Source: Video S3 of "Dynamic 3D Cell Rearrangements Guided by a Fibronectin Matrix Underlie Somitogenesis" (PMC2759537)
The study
The authors image live and fixed chick embryos in 3D to see how cells of the presomitic mesoderm (PSM) behave as somites form, and what the surrounding fibronectin matrix does in this.

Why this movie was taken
It is part of the basic description of somite formation; no inhibitor treatment is stated. A GFP plasmid was electroporated at stage HH4-5, giving a mosaic of GFP-positive (bright) and GFP-negative (dark) cells. Live two-photon stacks about 120 µm deep were taken every 10 min, 6 h in total, at 37-38°C and corrected for drift. The opening frame shows a whole embryo in yellow with the filmed region boxed. Segments follow in turn: a portion of the PSM, a zoom to a single somite, and a final zoom to a forming intersomitic cleft. Rostral is up, medial is left. Blue, red, green and yellow mark individual cells traced by the authors. A scale bar and pie-shaped clock appear in the opening inset; the bar's value is not legible.

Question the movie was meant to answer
How do individual cells change shape and position while a somite forms?

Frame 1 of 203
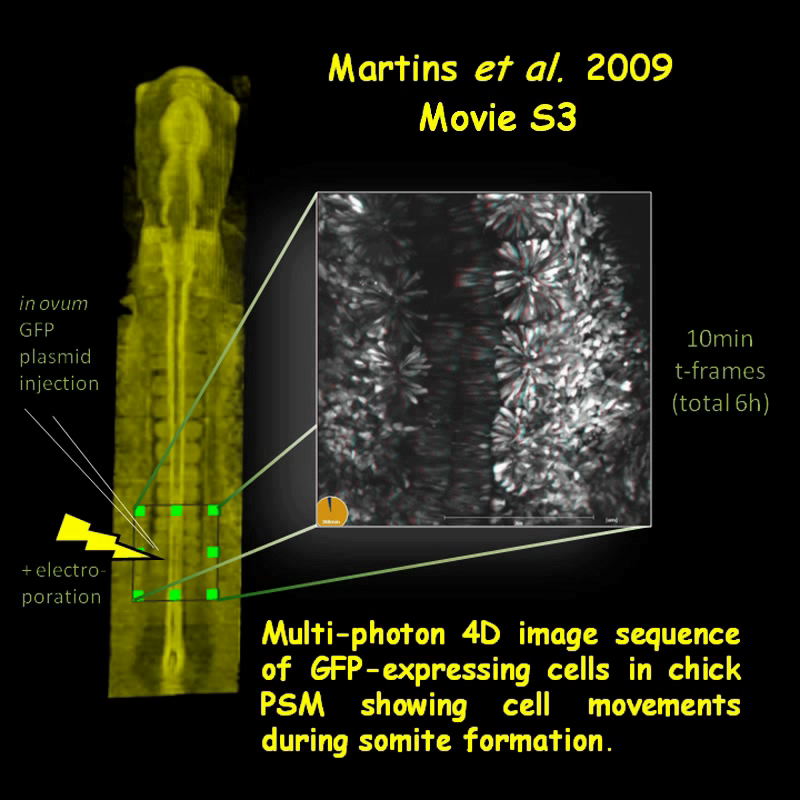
The paraxial mesoderm of this chick embryo is being cut into somites, paired blocks on either side of the neural tube that later give rise to vertebrae, muscle and dermis. From other work, a segmentation clock and a signalling gradient set where each boundary falls. PSM cells then undergo a mesenchymal-to-epithelial transition: they elongate, gather N-cadherin-rich apical ends around a central cavity, and anchor their basal ends to a surrounding fibronectin matrix. GFP fills only the electroporated cells, so individual shapes can be followed among dark, unlabelled neighbours; the matrix itself is not labelled.

The inset shows this rostral-to-caudal sequence in a single embryo. Rostral somites are already epithelial, their spindle-shaped cells arranged like spokes around a centre, with dark clefts separating neighbouring somites. More caudally the rosettes are less complete, and the PSM cells are mostly short and variously oriented, although some along the medial edge already look elongated and aligned. Lateral to the somites, probably in intermediate and lateral plate mesoderm, cells lack this radial order.

The nearly full clock suggests this is a late time point, so it previews the outcome. The traced cells should show whether cells elongate in place, move or exchange neighbours to get there.

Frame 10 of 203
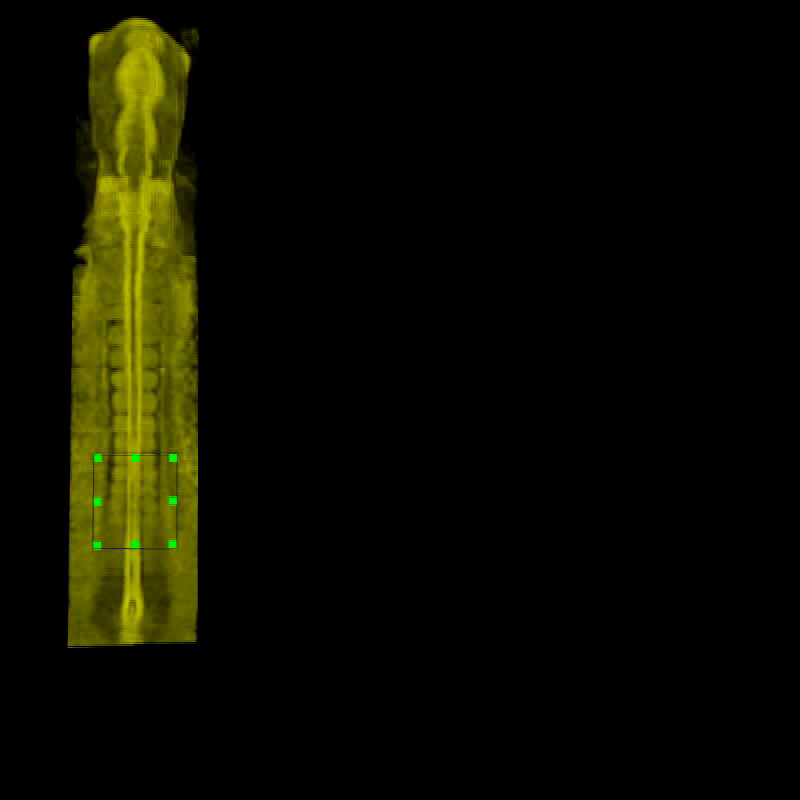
The embryo has not developed over this interval: the same still overview is shown without its labels, so nothing here bears on cell movement. It does show where along the body axis the filmed cells sit. Brain vesicles have expanded in the head, while at the caudal end the two bright neural walls diverge around a small opening, probably where the neural tube has yet to close. Development therefore runs from head to tail, and position along the axis works roughly as a record of age.

The paired somites follow that gradient. Sharp clefts separate the older blocks at matching levels on both sides of the neural tube, whereas the blocks become fainter within the boxed region and give way to unsegmented PSM. The box thus spans the segmentation front, where, from other work, a new chick somite pair forms about every 90 minutes. Six hours of filming should cover roughly four rounds.

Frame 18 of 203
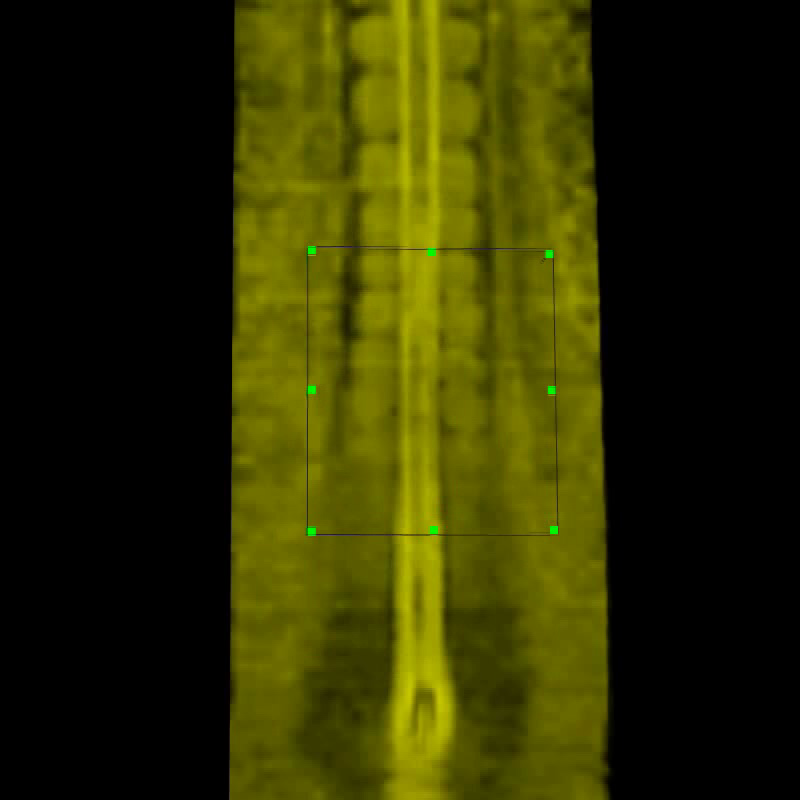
The embryo has not developed here: this is the same still, enlarged around the segmentation front, so it adds spatial detail but no cell behaviour.

The mesoderm can now be read as a series of stages. In the more rostral somites, rounded lateral corners and distinct clefts mark tissue that has separated into compact blocks. Within the boxed region the blocks become fainter, and caudal to them the PSM runs on both sides of the neural tube without visible clefts. The dark gap between somites and more lateral mesoderm also fades caudally, near the newest blocks. Paraxial tissue therefore seems to pull away from its lateral neighbours at about the stage when it divides into somites. Compaction and epithelialization, with fibronectin assembling at the new surfaces, would probably account for both, although uneven imaging depth could also weaken the caudal borders.

Individual cells are not resolved, so whether they elongate, move or exchange neighbours remains open.

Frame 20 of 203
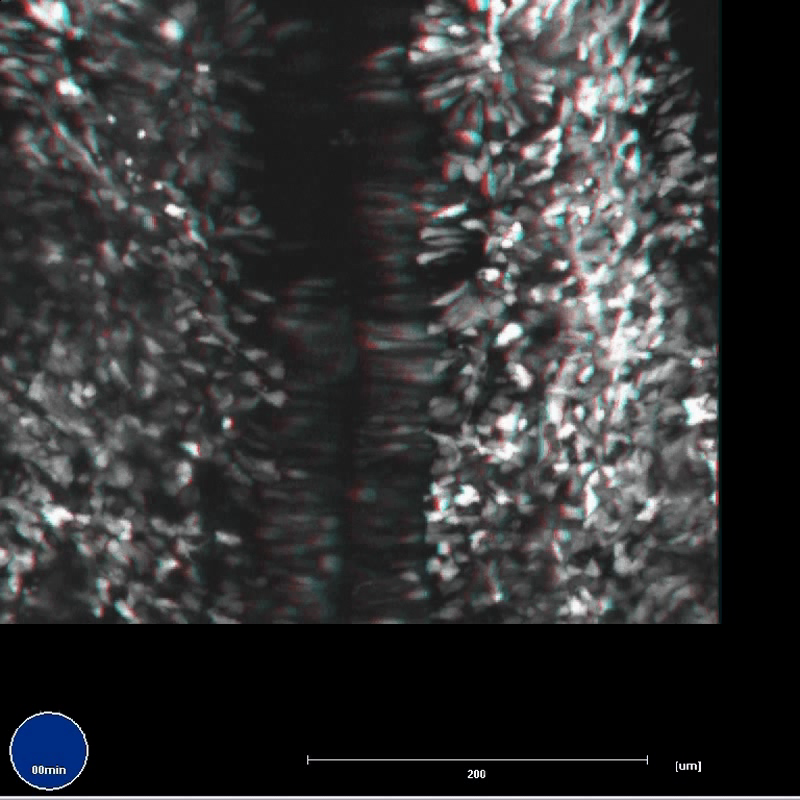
At the start of the six-hour recording, the mesoderm is caught partway through epithelialization, and individual cells can now be read along the segmentation front. On the more strongly labelled side, the most rostral somite already has spindle cells radiating from its centre. Just caudal to it, cells bordering the neural tube are elongated, roughly 25 µm long, and point mediolaterally, while those deeper in the tissue are shorter and variously oriented. Further caudally, even the medial cells are mostly rounded or irregular.

Medial cells therefore seem to polarize before a complete rosette forms. In fixed chick PSM, dorsal cells elongate first, then medial ones, and ventral and lateral cells last [PMC9919497], though overlapping lateral cells could exaggerate the difference here. What orients the medial cells is not shown. Fibronectin at the tissue edge could do so, but the authors describe the medial wall of the nascent somite as less well covered by it, so cues from the neural tube are also possible. The neural tube's thin transverse cells flank a dark midline, as expected of a pseudostratified epithelium around its lumen.

The fainter opposite side probably took up less GFP plasmid, so its weaker signal does not mean delayed development. One time point cannot show whether cells elongate in place.

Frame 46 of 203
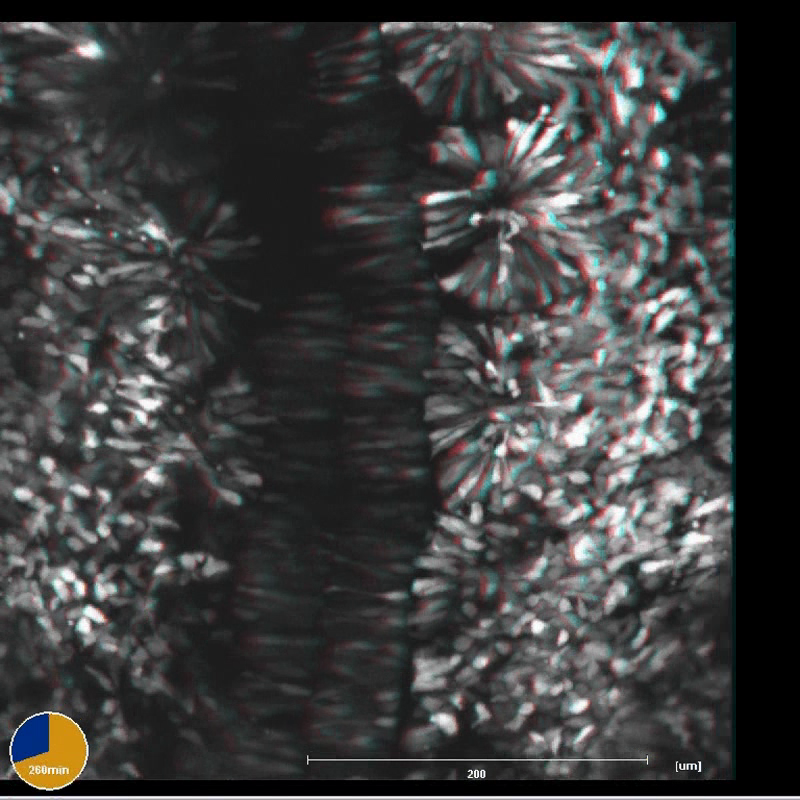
Over 260 min, epithelialization sweeps caudally and turns loosely ordered PSM into successive rosettes. On the brighter side, the tissue just caudal to the first somite gains radial order by about 130-170 min. By 220 min it is a nearly complete ring of spindle cells roughly 100 µm across, with a cleft behind it. Some compact cells remain in its core, which in other work stay mesenchymal.

The next block is following: its medial cells now fan out from a common centre while its lateral cells remain irregular. Further caudally, cells beside the neural tube have also elongated mediolaterally. This strengthens the idea that polarity starts medially, although overlapping lateral cells could still exaggerate the difference. Convergence on a centre fits apical ends gathering through N-cadherin adhesion, with basal ends probably anchored to fibronectin.

Rosettes at similar levels on the fainter side support weak labelling rather than delay. Because cells cannot be followed individually here, elongation in place and rearrangement both remain possible.

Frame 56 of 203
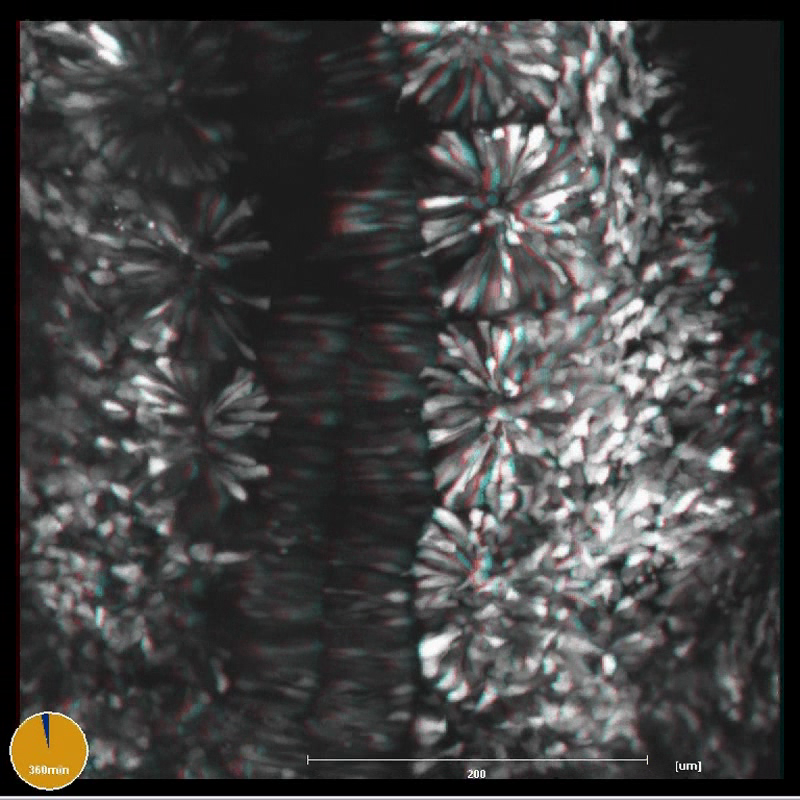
Over the next 100 min, roughly one expected somite cycle, epithelialization advances by about one block. On the brighter side, the fourth block's medial cells go from a loose mediolateral row to a small fan by about 310-330 min. By 360 min its caudal cells also tilt toward the same centre, giving a half-rosette about 115 µm long. The rostral part seems to lead, so the sweep probably acts within a block as well as between blocks. A notch beside the neural tube now marks its border with the third block, which is radial medially but still irregular laterally.

The second somite is maturing: its spokes are more even, and a cell that jutted into its rostral cleft no longer does. It may have been drawn into the epithelium, perhaps as its basal end settled on the border matrix, or it may have left the imaging plane.

On the fainter side, another medial fan has formed, repeating the medial-first pattern. Elongation in place and rearrangement still cannot be told apart.

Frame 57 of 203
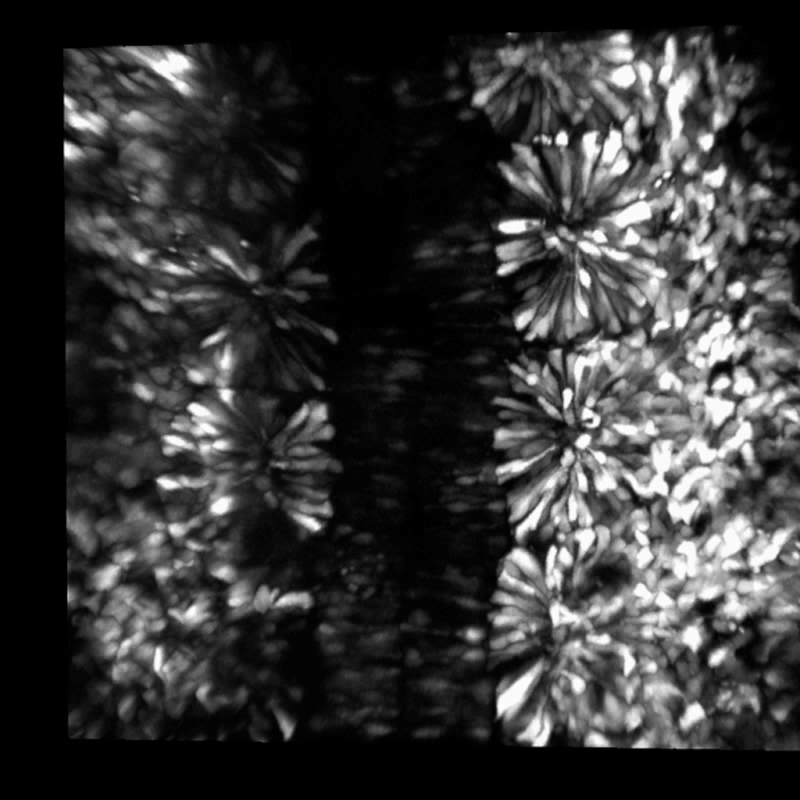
The mesoderm has probably developed further by a few tens of minutes. This clearer, still volume shows recognisably the same somites, but several cells have changed shape and the newest blocks are more ordered than at 360 min. No clock confirms the time, and part of the gain may come from the sharper view. On the brighter side, the fourth block's medial cells from both rostral and caudal ends are longer and converge on one centre, so the half-rosette is filling out. A dark patch lateral to them could be unlabelled cells or a real space. On the fainter side, the newest rosette also looks fuller.

In the third block, paler elongated cells lateral to the core now point toward its centre, so lateral epithelialization is under way, though overlapping cells probably hid some of it before. The lateral cells still lack the even spacing and clear outer border seen medially, so the medial lead survives in weaker form. Several short, compact cells sit where the spokes converge, perhaps core cells that have not joined the epithelium.

A single time point still cannot separate elongation in place from rearrangement.

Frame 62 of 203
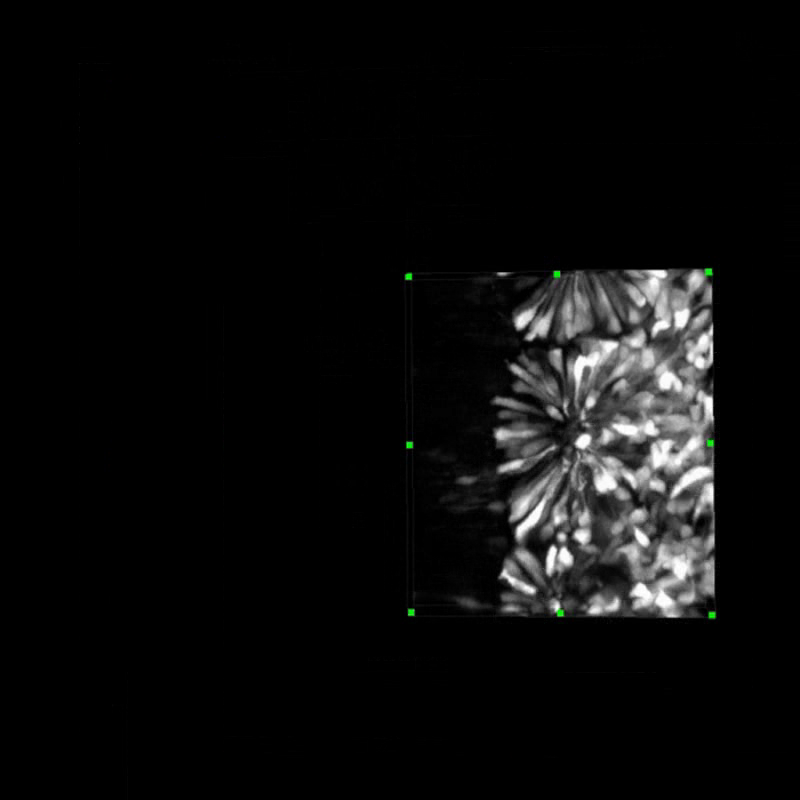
The tissue has not visibly developed here. The volume is being trimmed around the third block, and as cells at other depths drop out, that somite's architecture becomes easier to read.

Its medial and rostral cells form a nearly continuous fan, their inner ends tapering toward a small dark centre. This is probably where apical ends meet, though unlabelled cells could also fill the gap. Several bright compact cells that seemed to lie in the core are gone from this thinner slab, so some of the core cells I described earlier were overlapping from other depths; at least one remains near the centre.

The two borders differ in maturity. The rostral one is a clear cleft lined by the outer, presumably basal, ends of facing cells. The caudal one is notched beside the neural tube, but small rounded cells still lie between the blocks farther laterally. Less ordered lateral cells persist too, which supports the medial lead. How these cells reached their positions remains open.

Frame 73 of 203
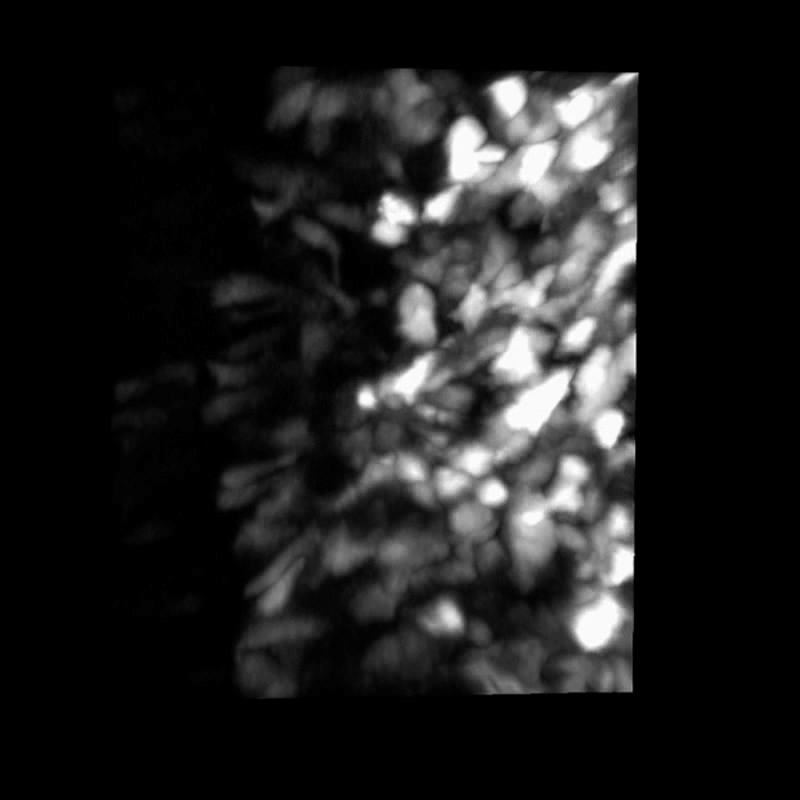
The somite seen as a finished rosette is shown again here from much earlier, since the fan is abruptly replaced by loose mesenchyme; this is a rewind, not a loss of epithelium. The same cells can be matched to the clocked overview at about 10 min when the segment begins and about 120 min when this interval ends, so nearly two hours pass.

In that time, the medial cells begin to polarize. Irregular cells beside the neural tube become a row of short mediolateral spindles, and the more caudal ones tilt toward the future centre. One more rostral cell sends a thin, curved process inward, perhaps an apical extension seeking adhesive contacts. Deeper cells stay variously oriented and keep changing shape and neighbours, so the medial lead holds up in this closer view.

The medial spindles shift little as they lengthen, which favours elongation largely in place there, with more rearrangement deeper. One bright cell becomes two rounded bodies, possibly a division, though overlapping cells could look the same.

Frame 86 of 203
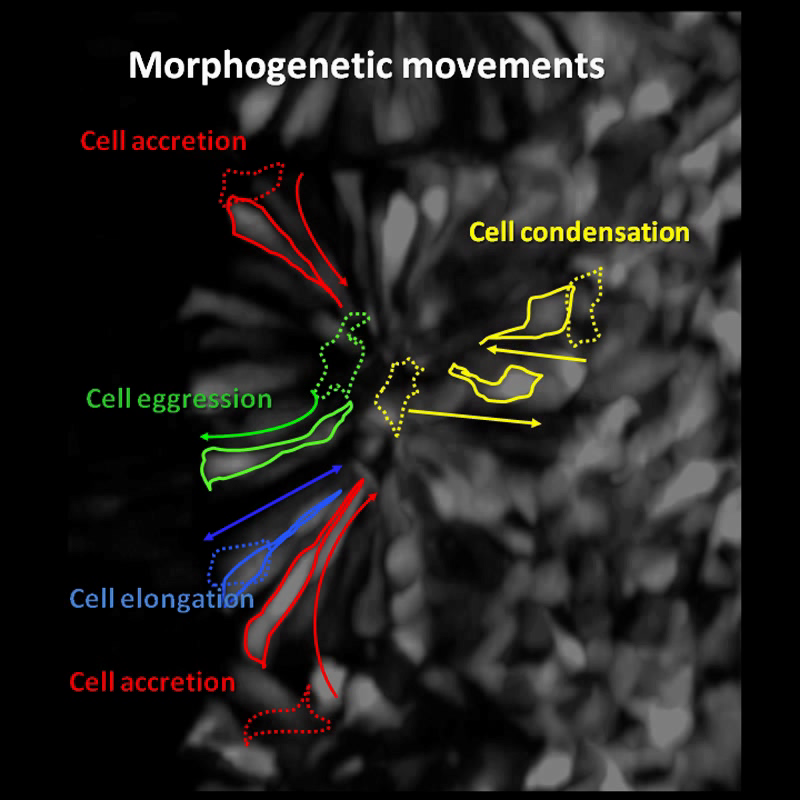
The somite becomes a rosette by both routes I had left open: some cells lengthen in place while others change position to join. Over nearly four hours, from about 120 to 350 min of the recording, the medial row bends into a fan whose tapered inner ends converge on one centre. Rostral and caudal cells then complete the arc, while clefts clear at both ends and lateral cells remain less ordered, supporting the medial lead.

The authors' start and end outlines separate the behaviours. One medial cell elongates with little displacement, but an inner cell moves outward into the medial epithelium, so my in-place reading there was too simple. Other time-lapse work has also seen cells from the core join the rosette [PMC9919497]. Cells at the rostral and caudal edges are drawn inward and turn radial (accretion). Laterally, one cell shifts inward and another outward from the core, converging into a forming layer.

Probably, apical N-cadherin adhesion gathers the tips while fibronectin anchors the bases; neither is labelled.

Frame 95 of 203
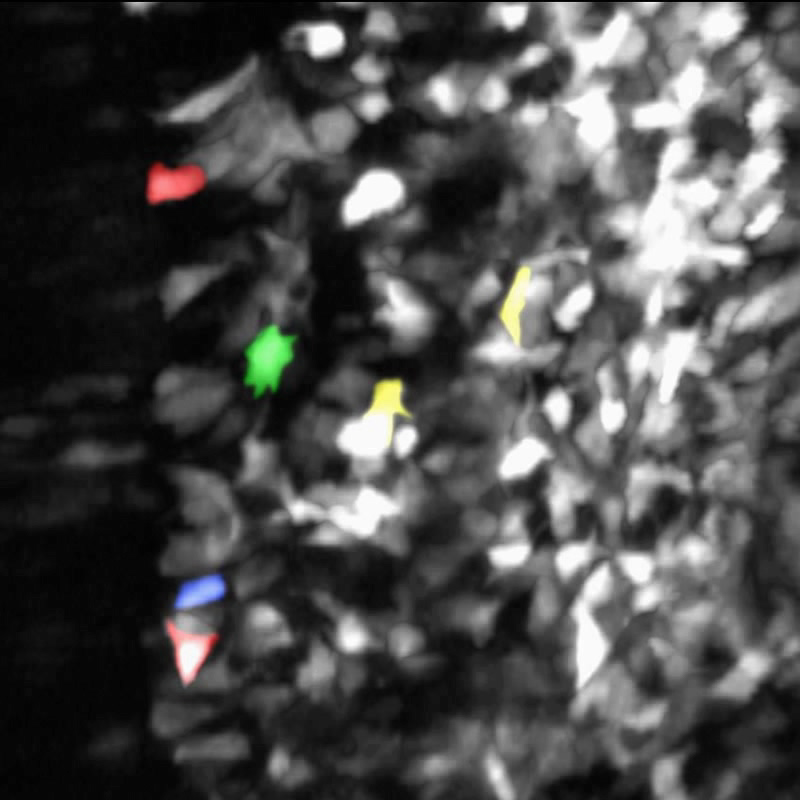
The somite is shown again at its mesenchymal stage, before the rosette forms. This is another rewind, to the very start of the recording, now with the traced cells marked, so it shows their starting states rather than any loss of epithelium. The tissue has no shared centre and no clear clefts at its future ends.

All six traced cells are still short, about 12-18 µm long. The future elongating cell already borders the neural tube and lies roughly mediolaterally, so it mainly has to lengthen. The egressing cell is star-shaped, with several short protrusions, and sits just inside the medial row. By the authors' outlines it therefore needs to insert outward by only about a cell length. The lateral condensing cell runs nearly rostrocaudally, across its later radial axis, so it must turn as well as shift.

Starting position thus seems to shape each cell's route into the epithelium. The protrusions probably probe for adhesive neighbours or matrix, but neither is labelled.

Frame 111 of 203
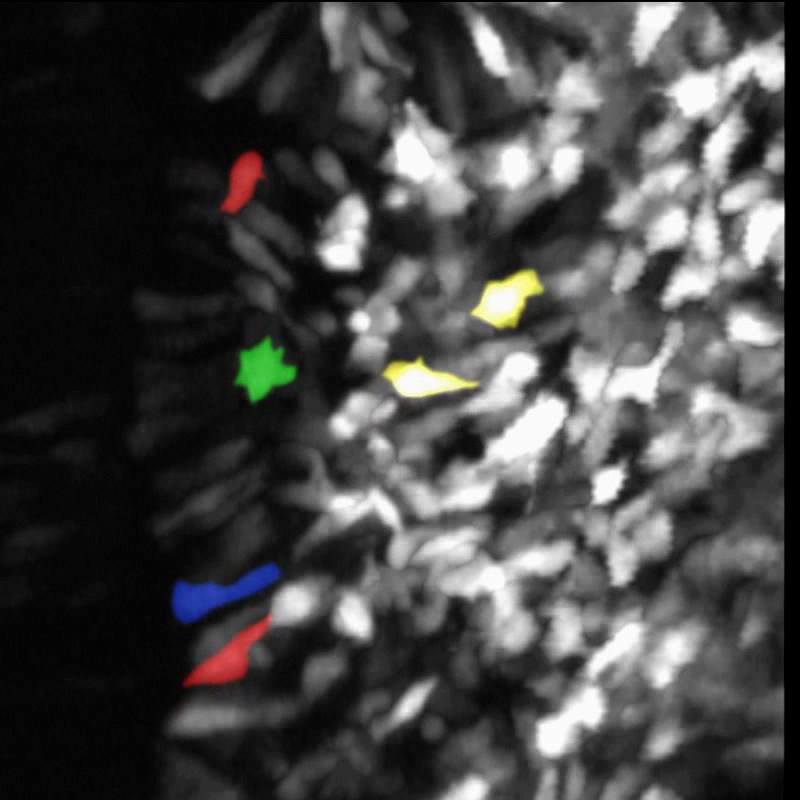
Polarization again starts along the neural tube, but the traced cells join it on different schedules. Over the first 160 min of the recording, the medial row narrows into slender spindles and a clear cleft separates it from the rostral somite.

The elongating cell keeps its outer end beside the neural tube while its length fluctuates between about 13 and 20 µm. It reaches about 25 µm only in the last half hour, as a thin inner process, which suggests a held base and an advancing apical end. The rostral accreting cell moves inward by about a cell length and stays near 15 µm long, its axis swinging repeatedly between mediolateral and nearly rostrocaudal, so it has not yet settled into a radial position. The caudal one mainly lengthens and tilts toward the centre.

The lateral condensing cell turns early but barely shifts, while its inner partner moves outward, narrowing the gap. The egressing cell repeatedly changes shape near the inner ends of the medial spindles with little net movement. It probably inserts into an already polarized layer, perhaps once it gains adhesion or reaches matrix.

